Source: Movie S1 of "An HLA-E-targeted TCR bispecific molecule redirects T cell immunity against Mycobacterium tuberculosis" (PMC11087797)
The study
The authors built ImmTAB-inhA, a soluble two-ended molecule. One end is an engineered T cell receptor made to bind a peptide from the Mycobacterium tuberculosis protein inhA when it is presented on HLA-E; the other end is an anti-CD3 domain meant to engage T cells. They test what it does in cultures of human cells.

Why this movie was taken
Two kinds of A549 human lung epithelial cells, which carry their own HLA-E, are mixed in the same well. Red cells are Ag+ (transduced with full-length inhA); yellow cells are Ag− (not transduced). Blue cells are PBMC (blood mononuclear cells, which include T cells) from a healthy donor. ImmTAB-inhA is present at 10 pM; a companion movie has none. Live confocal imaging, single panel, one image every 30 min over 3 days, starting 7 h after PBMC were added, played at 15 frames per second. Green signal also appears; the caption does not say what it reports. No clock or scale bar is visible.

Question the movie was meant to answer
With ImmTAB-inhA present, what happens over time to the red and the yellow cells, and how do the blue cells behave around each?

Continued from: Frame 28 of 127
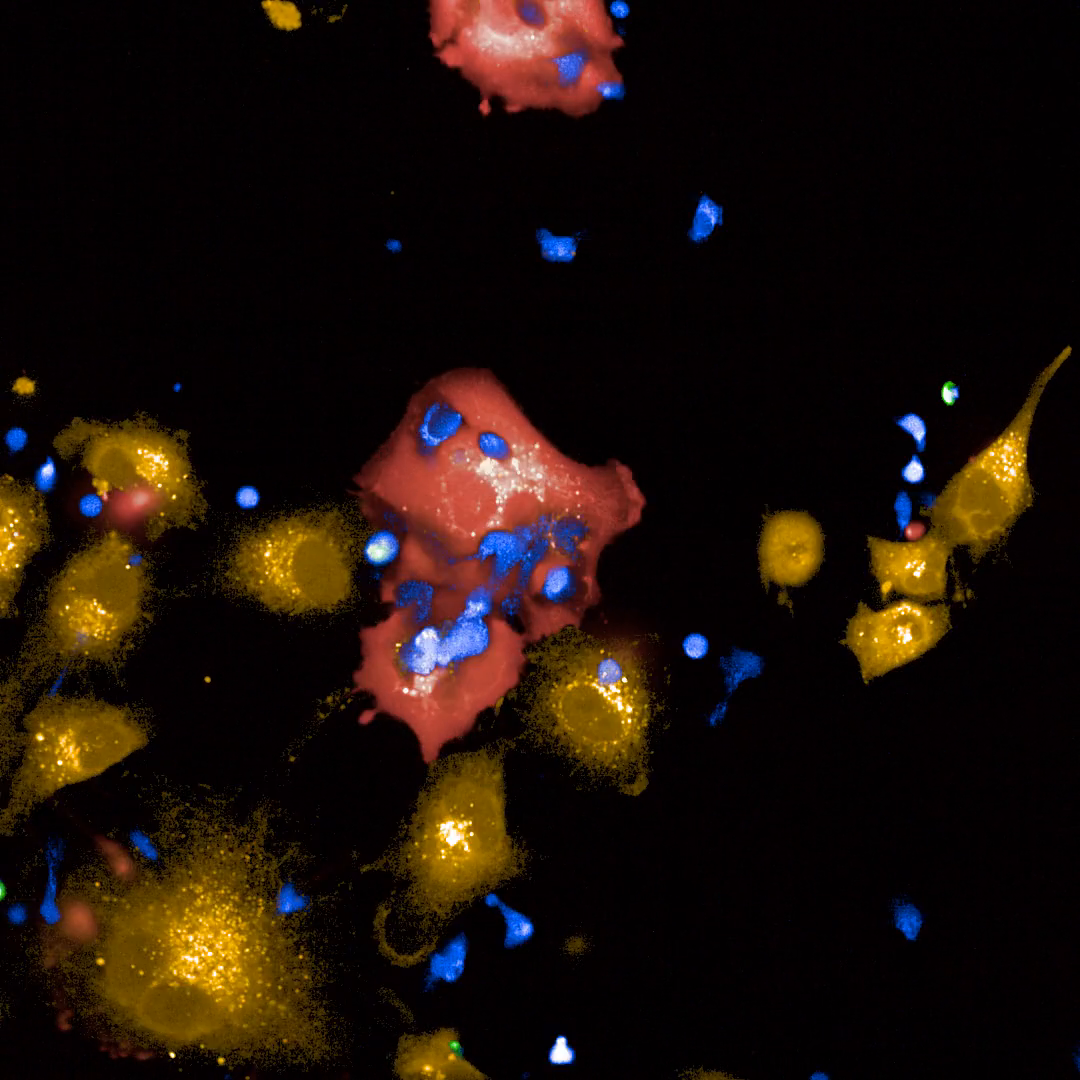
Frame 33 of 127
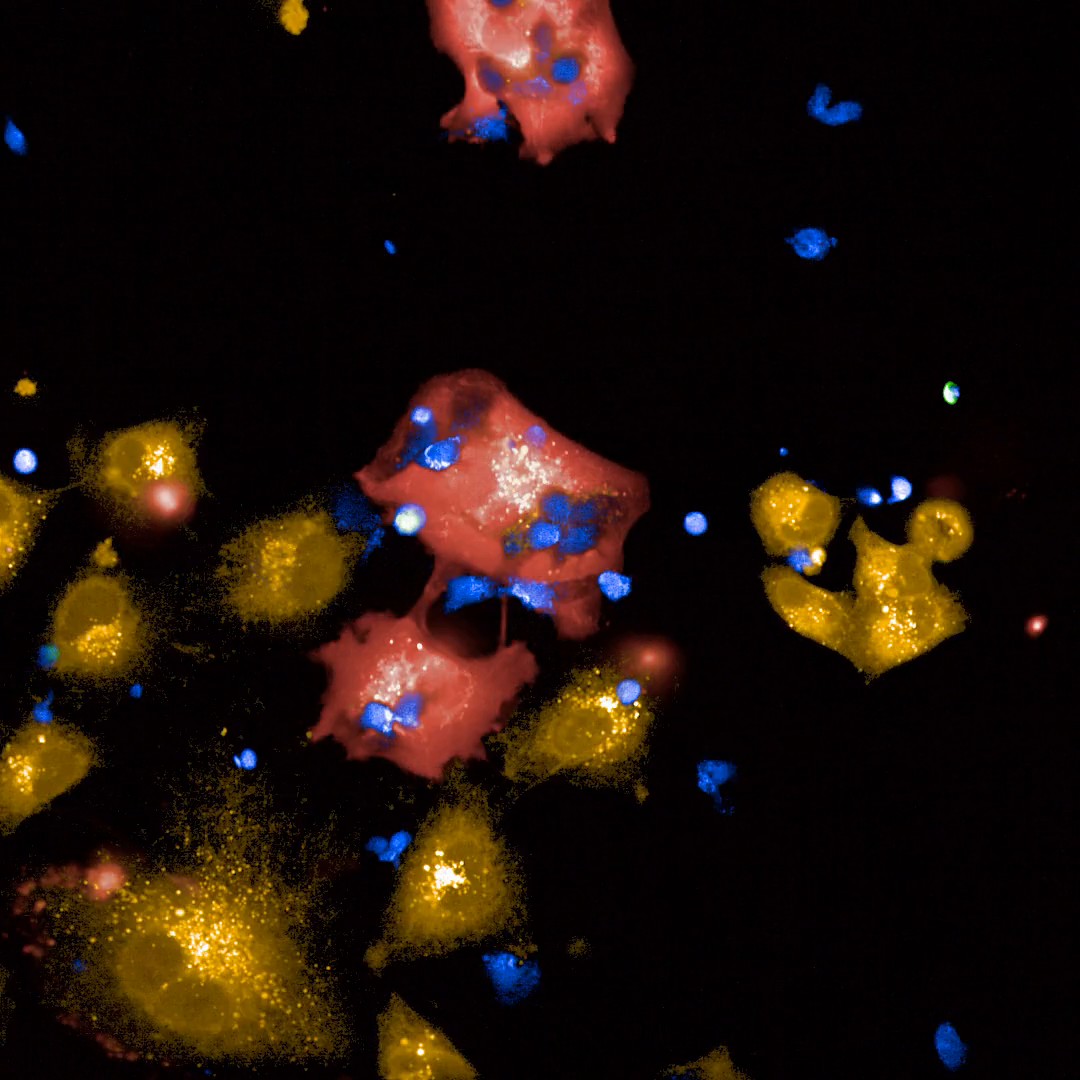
T cells remain on the Ag+ cells, but their contacts are dynamic rather than locked in place. The merged mass over the large Ag+ cell and the surviving daughter persists to about 21.5 h of co-culture, then separates. By 23 h several PBMC form a compact group on the large cell, others line its lower edge, and only about two lie on the daughter. My "consolidating" was therefore too strong. T cells may be detaching and re-engaging, as cytotoxic T cells do elsewhere.

Neither target has died. As the mass loosens, the large cell's cytoplasm looks more continuous, favouring displacement by T cells over early injury. The daughter pulls away, leaving thin strands across the gap, which suits motility or contractile stress. The top Ag+ cell keeps several PBMC, so accumulation is not unique to the central pair.

The rounded right-hand Ag− cell becomes two spread daughters within 30 min, confirming mitosis. Its elongated neighbour rounds only at the end, probably to divide, though its outcome is open.

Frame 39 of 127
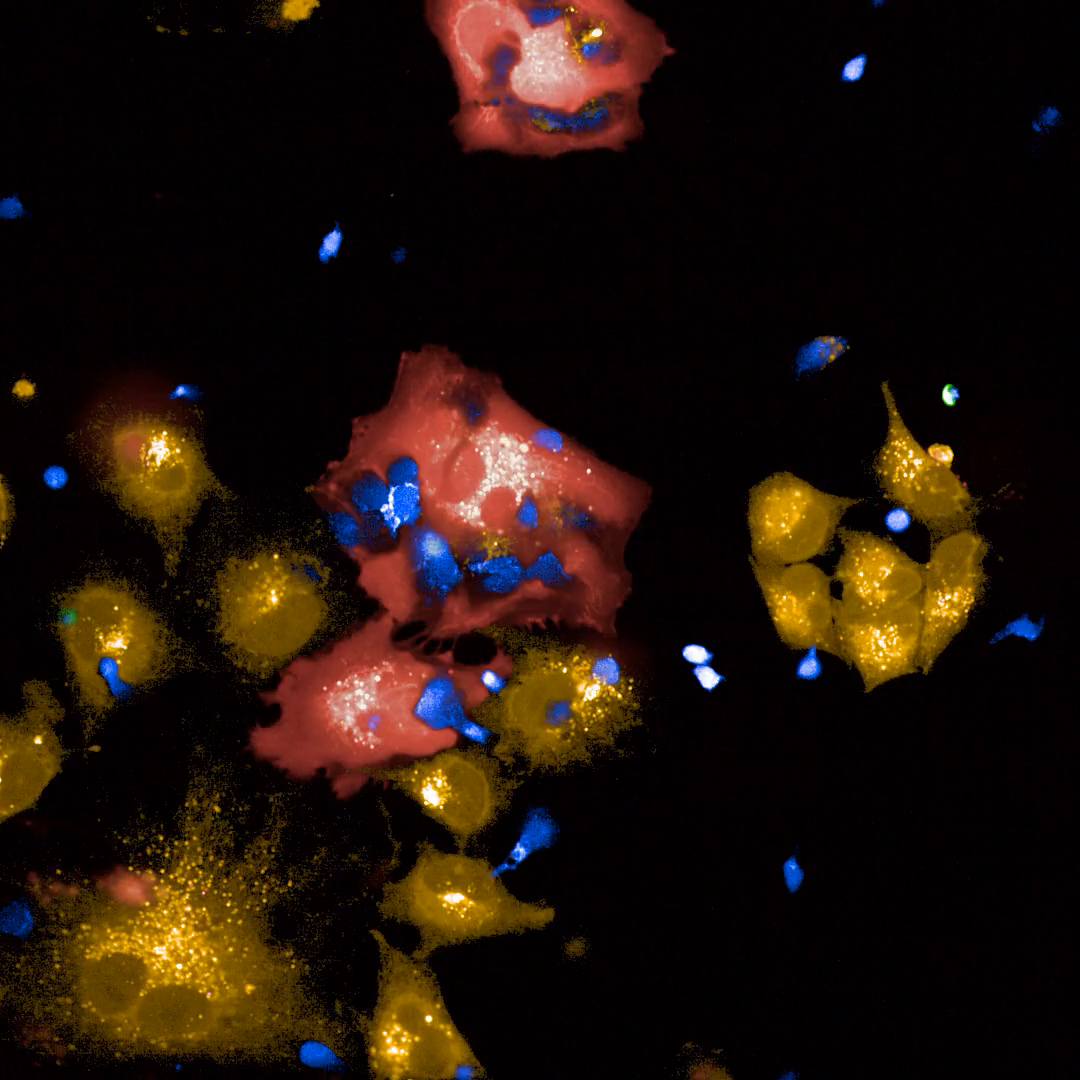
T cells on the Ag+ cells are probably becoming activated while still shifting their contacts. Between 23 and 26 h of co-culture, PBMC on the large Ag+ cell spread over its lower half and then regroup toward its left and lower sides. Several now look larger, and some trail a tail-like uropod, as CD3-triggered blasts would, although monocytes could look similar. The gap to the surviving daughter closes and then partly reopens across thin strands, so this contact is labile rather than steadily failing. Both cells stay adherent. The top Ag+ cell also remains attached, but brightens around its nucleus while PBMC line its lower edge; thickening or early injury are possible.

Several PBMC also cross onto the Ag− cell beside the daughter, then thin out, leaving it spread, which argues against damage from proximity alone. Just below, another Ag− cell rounds and within 30 min becomes two adherent daughters. The rounded right-hand Ag− cell was also in mitosis: it is two small bodies by 23.5 h, and both spread within the next 30 min.

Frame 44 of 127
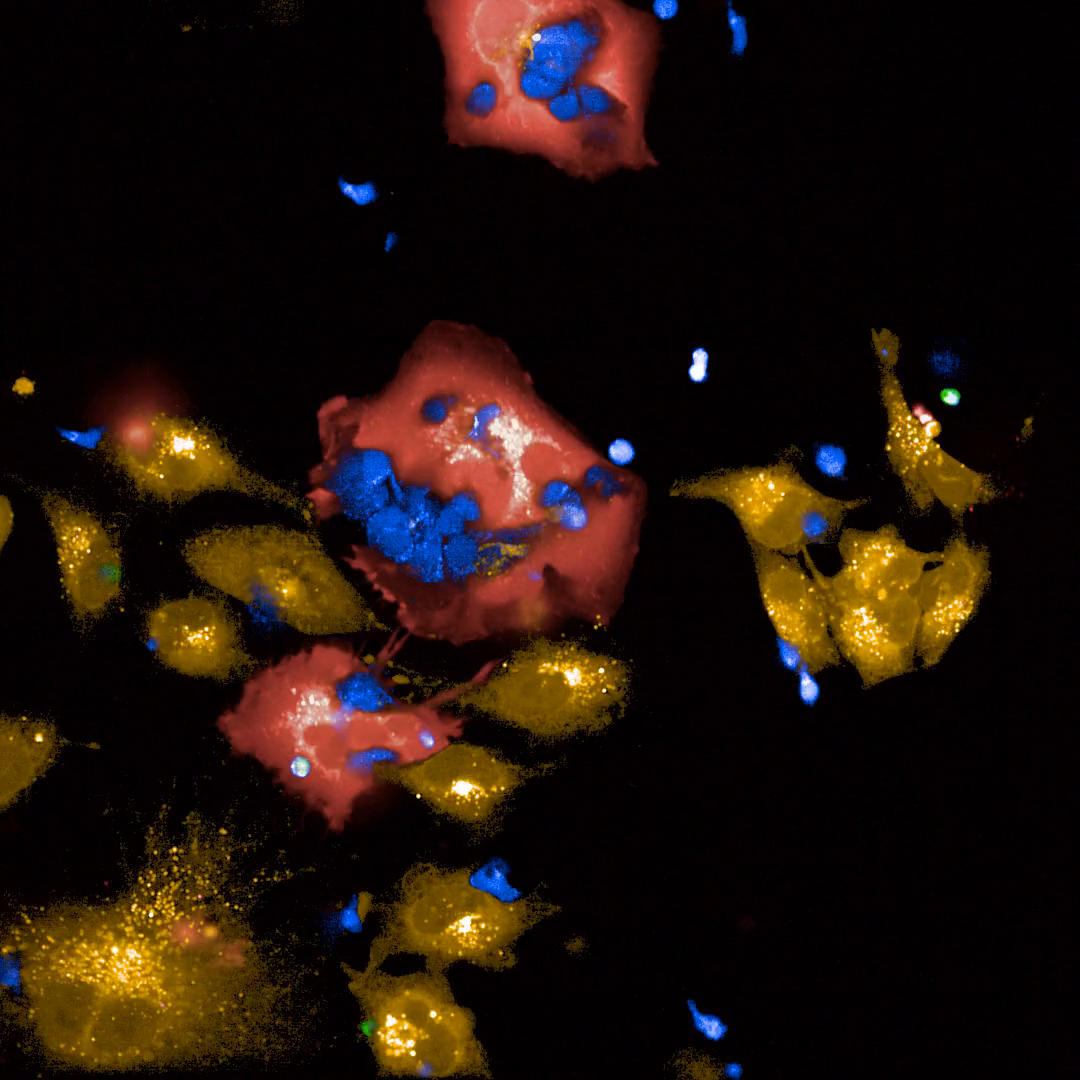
T cells are now massing on two Ag+ cells at once, which strengthens the case for ImmTAB-directed recognition. By 28.5 h of co-culture, PBMC on the large Ag+ cell pack into a dense group toward its left side, while those on the top Ag+ cell move from its lower edge into a central clump. Many clustered cells look larger and dimmer than the small, bright PBMC elsewhere, as CD3-triggered blasts would. They probably also adhere to each other through LFA-1 and ICAM-1.

Both targets remain spread, and the top cell's perinuclear brightening has eased, so it was not progressive injury. The surviving daughter draws away from the large cell, leaving thin retraction strands, but stays attached beneath several PBMC. The undefined signal appears briefly at the large cell's lower edge without any collapse.

At the left, an Ag− cell touched by a PBMC rounds and within 30 min becomes two daughters, which re-spread, so that contact did not block division.

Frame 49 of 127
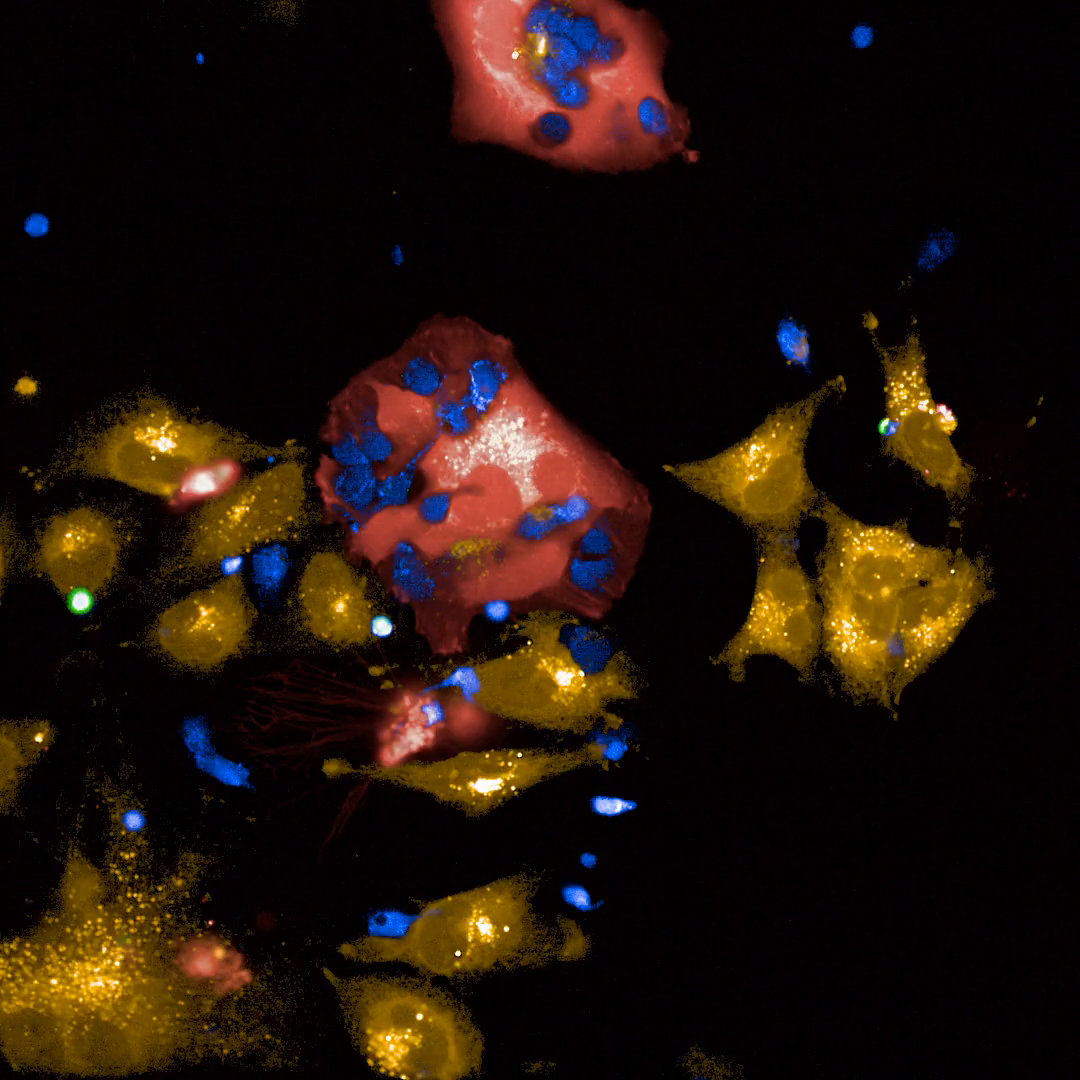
T cells have probably made their second kill: the surviving Ag+ daughter, still broadly spread at 30 h of co-culture, collapses within 30 min into a compact bright body, leaving long retraction fibres on the substrate. Mitosis also leaves such fibres, but by 31 h the body is lumpy, with blurred material beside it and PBMC on it, and has not re-spread. Perforin and granzymes delivered over hours of contact would explain this abrupt failure of adhesion. It shows none of the undefined signal.

The two adjacent Ag− cells stay attached, even with PBMC crossing them, and one elongates. Another Ag− cell, beside the large Ag+ cell, divides next to a PBMC, so damage remains selective.

The large Ag+ cell survives as its dense PBMC group loosens into several patches, leaving parts of its margin looking thin. The top Ag+ cell also holds on beneath its clump. The daughter carried far fewer PBMC, so cluster size alone does not predict death; larger cells may tolerate more hits.

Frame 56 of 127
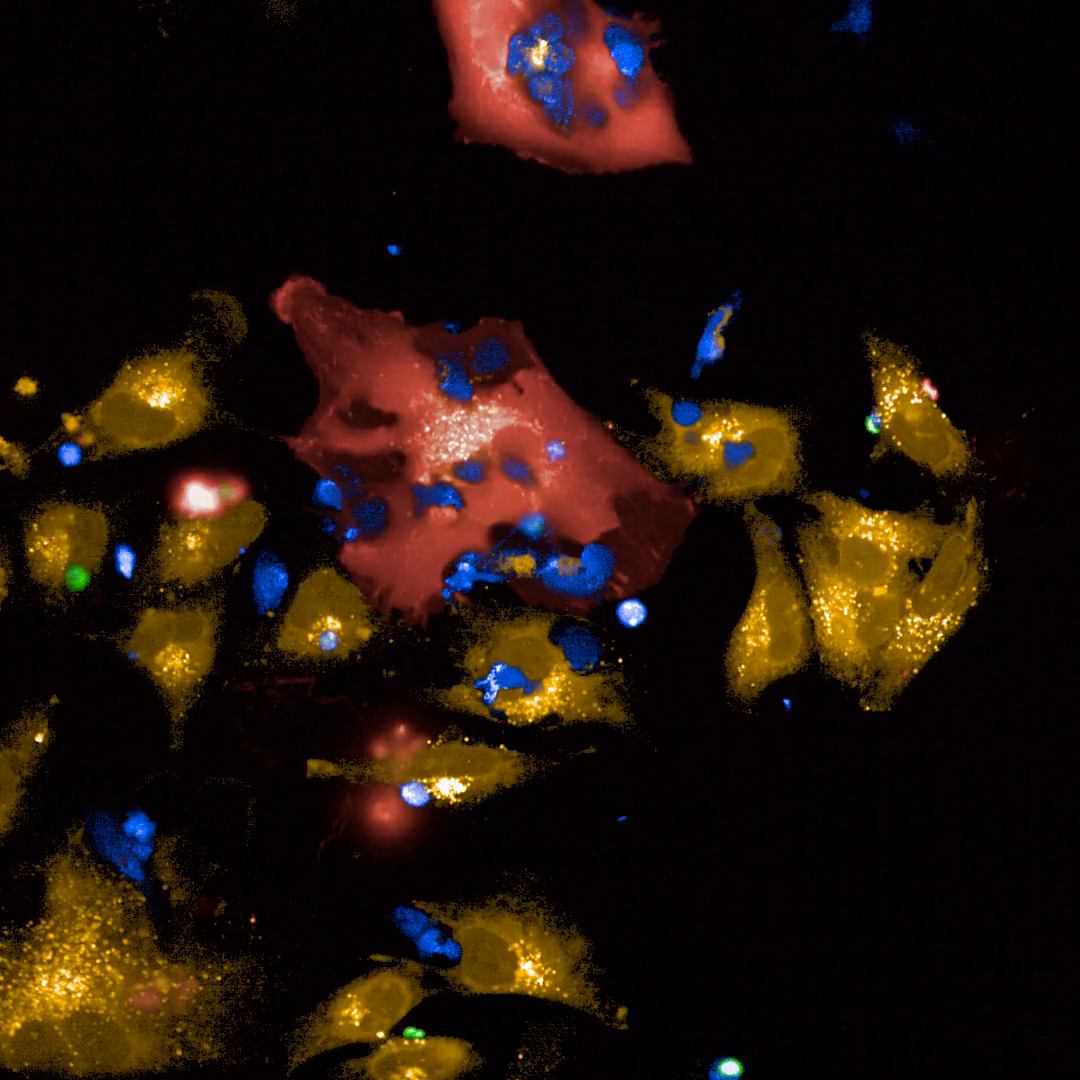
The second kill now looks firmer, although the Ag+ daughter may have been dividing when it failed. By 31.5 h of co-culture its collapsed material forms two lumpy bodies, which could be fragments or abortive daughters. Neither re-spreads over the next 3 h, both blur and dwindle, and the retraction fibres fade, unlike the rapid recovery after earlier mitoses.

The large Ag+ cell stays alive under sustained engagement. PBMC shift from its left side toward its lower edge, forming an irregular, partly merged band, while it pushes broad protrusions to both sides. It appears to have two nuclei, so its size and cytoplasmic reserve may help it repair or dilute perforin and granzyme hits. The top Ag+ cell also holds on beneath its clump.

Ag− cells still tolerate contact: several carry PBMC and remain spread, and one near the bottom rounds, then becomes two daughters within 30 min. Some irregular PBMC carry Ag− label, perhaps from debris taken up by monocytes, so not every clustered PBMC need be a T cell.

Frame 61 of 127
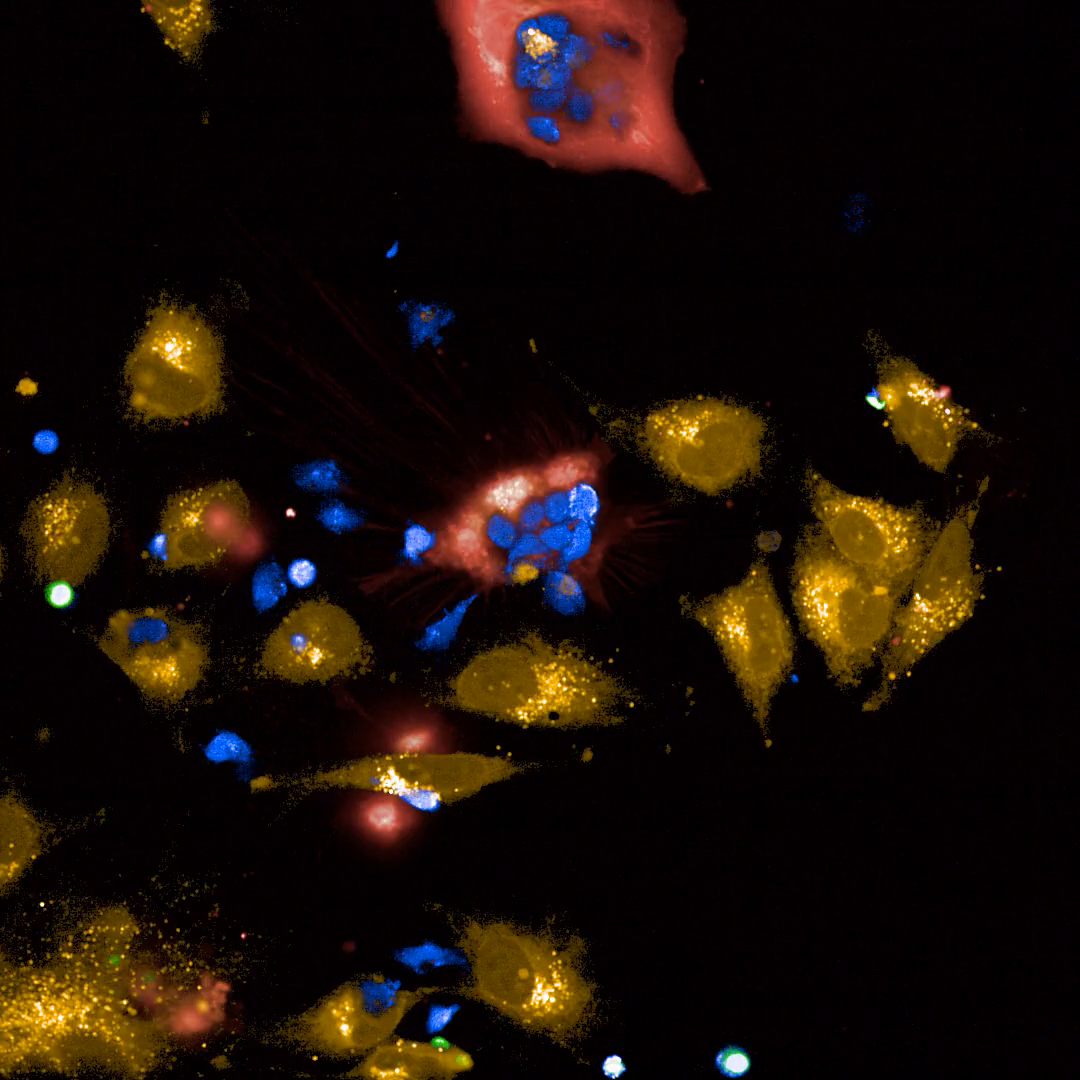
T cells have probably felled the large Ag+ cell, whose hold on the substrate fails within 30 min after about a day of visible engagement. Up to 36.5 h of co-culture it is still spread, extending a long protrusion away from the PBMC, which mass toward its lower right side. By 37 h it has collapsed to a small, lumpy body beneath a tight PBMC cluster, with retraction fibres radiating from its former footprint. Accumulated perforin and granzyme hits could cross a threshold, with caspases dismantling focal adhesions while actomyosin contracts. It contracts toward the cluster, which suits damage there. Mitotic entry is not excluded; failure to re-spread would settle it. It shows none of the undefined signal, so that signal does not track this loss of adhesion.

The nearest Ag− cells remain spread, even as PBMC cross some of them, so damage stays confined to the Ag+ cell. The top Ag+ cell still holds on beneath its clump, and the earlier daughter's remains have not re-spread.

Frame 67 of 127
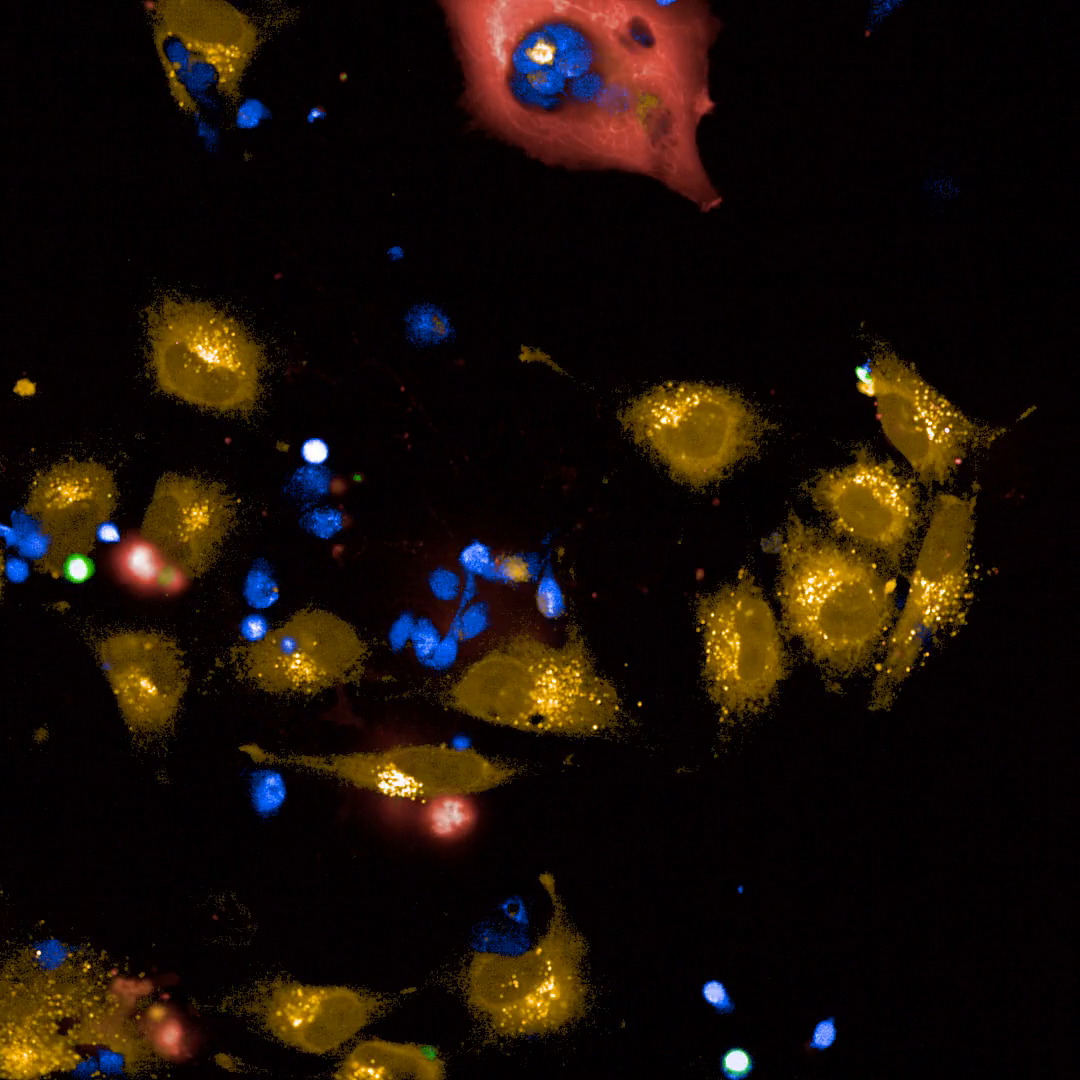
The large Ag+ cell is now a convincing kill: it never re-spreads, whereas dividing neighbours recovered within about 30 min to an hour. After its adhesion failed at 37 h of co-culture, the body shrinks further, stays tethered by one thick strand at 38 h, looks lumpy and probably blebbed at 39 h, and by 40 h leaves only faint haze. The strand thins into beaded threads that then vanish. Caspase-driven contraction and detachment would fit, with the blur suggesting the body is lifting out of the focal plane. It still shows no clear undefined signal.

T cells probably disengage once the target is gone. Few PBMC are in focus on the failing body, but by 40 h about eight lie loosely over its former footprint, free to seek other targets.

The Ag− cell bordering this site stays spread, as does the upper-left one that gains several PBMC, so bystander killing remains unseen. The top Ag+ cell survives beneath a tighter, rounder clump.

